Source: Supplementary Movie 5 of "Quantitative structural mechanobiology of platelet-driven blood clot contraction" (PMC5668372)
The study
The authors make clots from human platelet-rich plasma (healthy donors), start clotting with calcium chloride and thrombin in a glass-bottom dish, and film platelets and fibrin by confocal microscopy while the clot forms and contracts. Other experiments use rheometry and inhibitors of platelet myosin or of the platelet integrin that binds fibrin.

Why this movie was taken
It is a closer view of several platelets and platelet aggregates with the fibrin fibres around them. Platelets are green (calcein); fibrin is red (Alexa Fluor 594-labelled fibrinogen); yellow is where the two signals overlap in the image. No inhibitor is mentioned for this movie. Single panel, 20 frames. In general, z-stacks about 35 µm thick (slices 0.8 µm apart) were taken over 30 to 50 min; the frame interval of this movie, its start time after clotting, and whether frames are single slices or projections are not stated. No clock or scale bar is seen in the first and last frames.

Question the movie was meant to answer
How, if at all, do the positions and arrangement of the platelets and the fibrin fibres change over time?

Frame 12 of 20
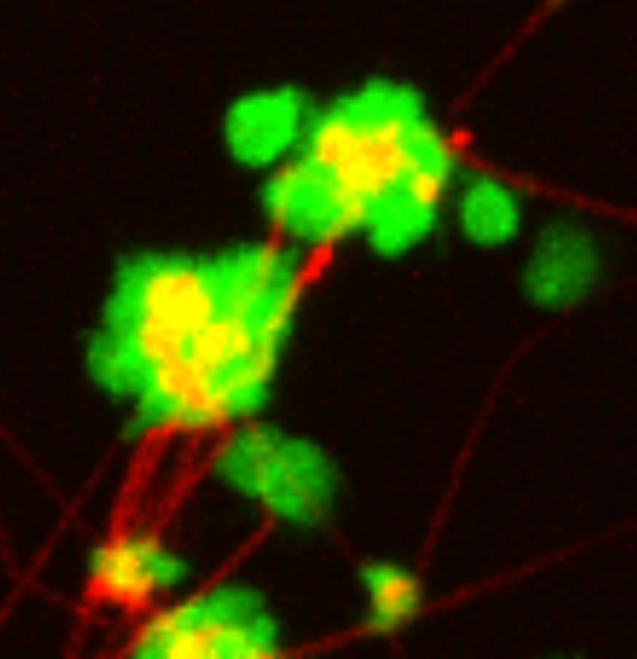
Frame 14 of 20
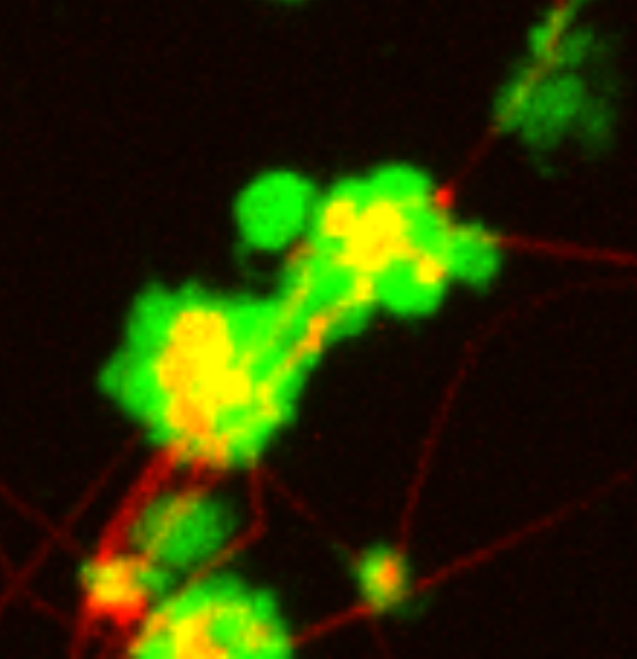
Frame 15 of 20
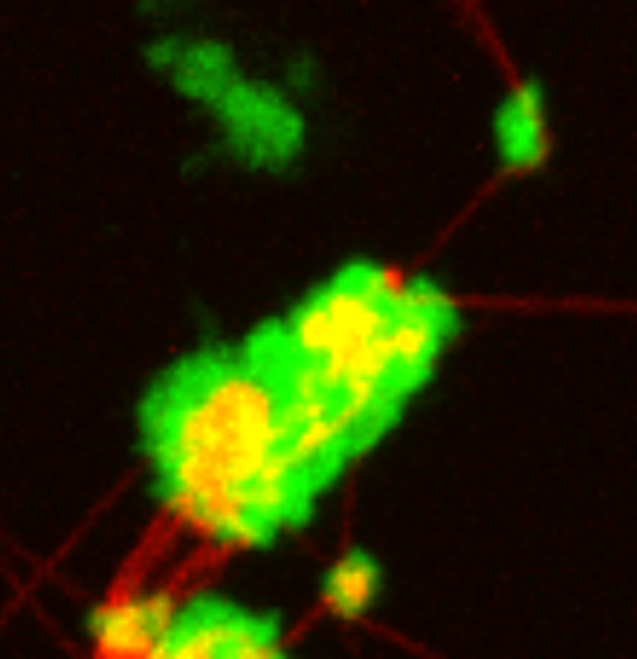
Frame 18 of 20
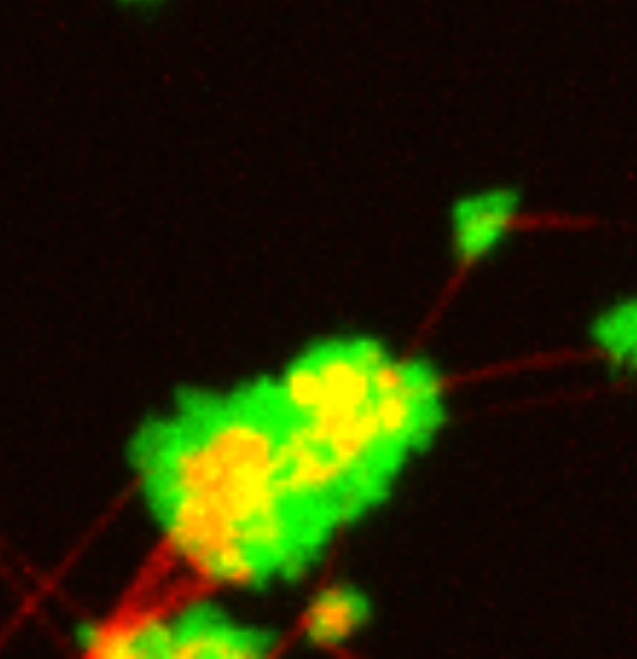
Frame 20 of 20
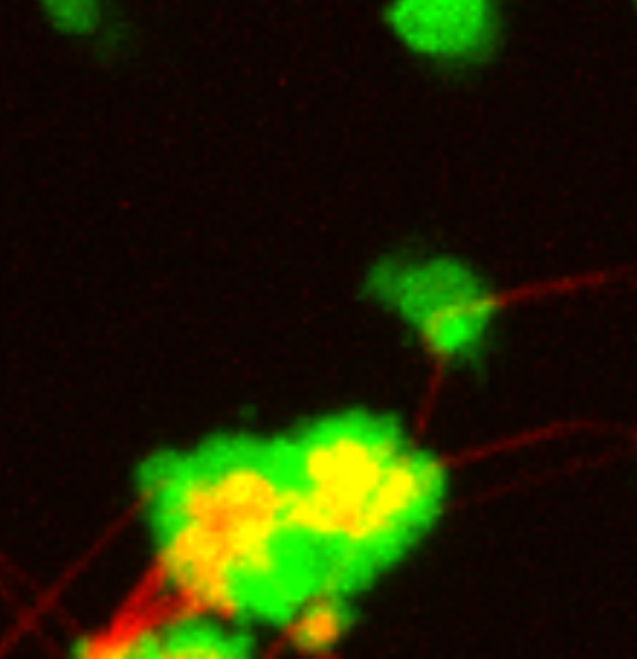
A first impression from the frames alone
The apparent downward drift is a graded collapse toward a nearly stationary bottom aggregate. Frames: from frame 11 to 20 the upper core travels furthest downward, the lower-left core less and the lower body much less, while the visible part of the bottom aggregate barely moves. In the 14 to 15 step the upper core, bead and lower-left core shift strongly, the lower body about half as much, and the bottom aggregate and small fibrin-bearing platelet hardly move vertically. Rigid stage drift would move them all equally. The notes centre the story on two fusing cores and treat much of the rest as common shift. Inference: the sink of this contraction lies at or beyond the lower edge, and the lower-left-to-bottom link shortens by a fraction comparable to the core-to-core link. The bottom aggregate may be glass-anchored, larger or better connected.

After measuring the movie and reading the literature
Contracting clot: graded motion, but no proven anchor
In the second half of one movie, platelet clumps farther from the lower edge move down more, as expected in a shrinking fibre network, and nothing measured shows that the bottom clump is a special anchor.

What cannot be tested comes first: no mark fixed to the glass is visible and the bottom clump is cut by the frame, so these files cannot show where contraction converges.

As platelets contract a clot they pull on fibrin and draw neighbouring clumps together. The first reader saw that in frames 11-20 the upper clump moves down most, the lower-left clump less and a clump at the bottom edge hardly at all, and proposed a sink at or beyond that edge.

The gradient is real, in one field and four tracked objects. Net downward shifts are 373 and 215 px for the two cores, and about 25 px for both the small platelet and the visible top of the bottom clump. All three distances among the cores and small platelet shrink by 51-70%, and the lower-left core approaches the bottom clump by roughly 56-68%. Rigid drift alone is excluded.

The anchor is not established. In frames 11-14 the bottom clump and small platelet move up, toward the mass, and the height of zero motion lies inside the picture; afterwards they move down and it shifts to or past the edge. The small platelet also slides 75 px left. Common translation is present in frames 5-9.

Graded shrinkage is enough to explain the pattern, but it is not uniform: the triangle of tracked objects shortened to 0.6 in one direction and 0.3 in the other, and the small platelet's vertical gap to the bottom clump did not close.

Are large clumps hubs elsewhere? In Movie 7, size was unrelated to local convergence among 63 platelets (rho -0.04). One of the six largest was mildly convergent, and the test would miss sinks below about 10%. This is weak evidence against hubs.

Unequal tethering is a possible, untested cause of the direction: one fibre above the upper core kinks and becomes a stub over frames 13-16, and Movie 6 also collapses to one side. Focus loss is not excluded.

The large 14-15 step probably spans a longer interval, since figure time labels fit uneven spacing and Movie 6 has a doubled step there, although the sizes do not match the labels exactly.

The paper shows this movie in Fig. 3a, cropped to the two cores, and reports a still centre and faster edge in Fig. 6 and Supplementary Note 2. Kovalenko et al. (PMC7998474) explain inward motion by one-sided connections. Only local numbers are new here.

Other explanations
1. BA is a special local sink (glass-bound, larger or better connected): about 8%. For: net shift only 25 px; thick fibre bundle leads toward it. Against: it moves up then down; size, depth and attachment are unseen; links not ending on it shorten as much. Movie 7 test: 74 platelets tracked frames 2-18, 63 scored; size against convergence rho = -0.04, p = 0.73. One of the 6 largest did show convergence 1.8 SD above average (-0.047; mean 0.002, SD 0.027), which speaks for a hub; the other 5 did not (within 1 SD). The positive control was seen only at a 10% imposed sink (z -3.3; 3% gave -0.9, 6% gave -1.9), and overall contraction was small then, so this is weak evidence against.
2. Sink farther off-field, BA a passenger: about 40%, compatible with the best explanation. For: BA moves down after 14; zero height 656-678. Against: zero height is in-field in 11-14.
3. Convergence centre in the fused mass, hidden by downward drift: about 20%, also compatible with ordinary contraction. For: BA and SP rise toward it in 11-14; common translation in 5-9. Against: all tracked objects descend after 14. No fiducial decides between 2 and 3.
4. Pure stage drift: under 2%, excluded by distances.
5. The 14-15 step as a true burst: about 25%. A longer interval is likelier: Fig. 3a labels 0, 420, 780 s match frames 5, 12, 15 by eye, and Movie 6 has a doubled step there (-58, -60 against about -28). Against: the steps are only 2-3 times larger where the labels imply about fourfold.
6. Focus or out-of-plane motion: not excluded.

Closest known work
PMC5668372 (source, opened in part) is nearest: graded motion, slow centre and fast edge, at clot scale; it does not map this 30 µm field.
PMC7998474 (opened at passages): border platelets, connected on one side only, get a net inward pull and move fastest; central ones are balanced. Model and bulk clots, not single chains imaged live.
PMC10449797 (opened at passages): modelled contraction carries platelets passively into clusters, which shift toward the clot core.
PMC5007339 (opened at passages): telescopic actomyosin contraction, speed growing with size; different material.
PMC5067607 (search entry only): boundaries and anisotropic attachment steer active-gel contraction.
PMC9192180 (search entry only): global and internal-aggregate contraction measured separately.
Left as new: only local numbers for one field.

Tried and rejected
Component centroids failed once cores merged; template matching used instead. Edge-clipped satellite (after frame 15) and BA centroids rejected; BA contour used. Lower-left fibre crossing tried as a fixed mark; it moved 28 px and its backward match at frame 14 was poor (0.59). SP template matches at frames 5-6 were poor (0.64, 0.54); blob centroids used there. Movie 6's leftmost track is unreliable after about frame 16. Shared stage drift between Movies 5 and 6: no clear match beyond the 14-15 step. Hub test in Movie 7: no size effect among 63 platelets, 1 of 6 largest mildly convergent, insensitive to sinks weaker than about 10%. Description as uniform shrinkage withdrawn because of direction-dependent strain.

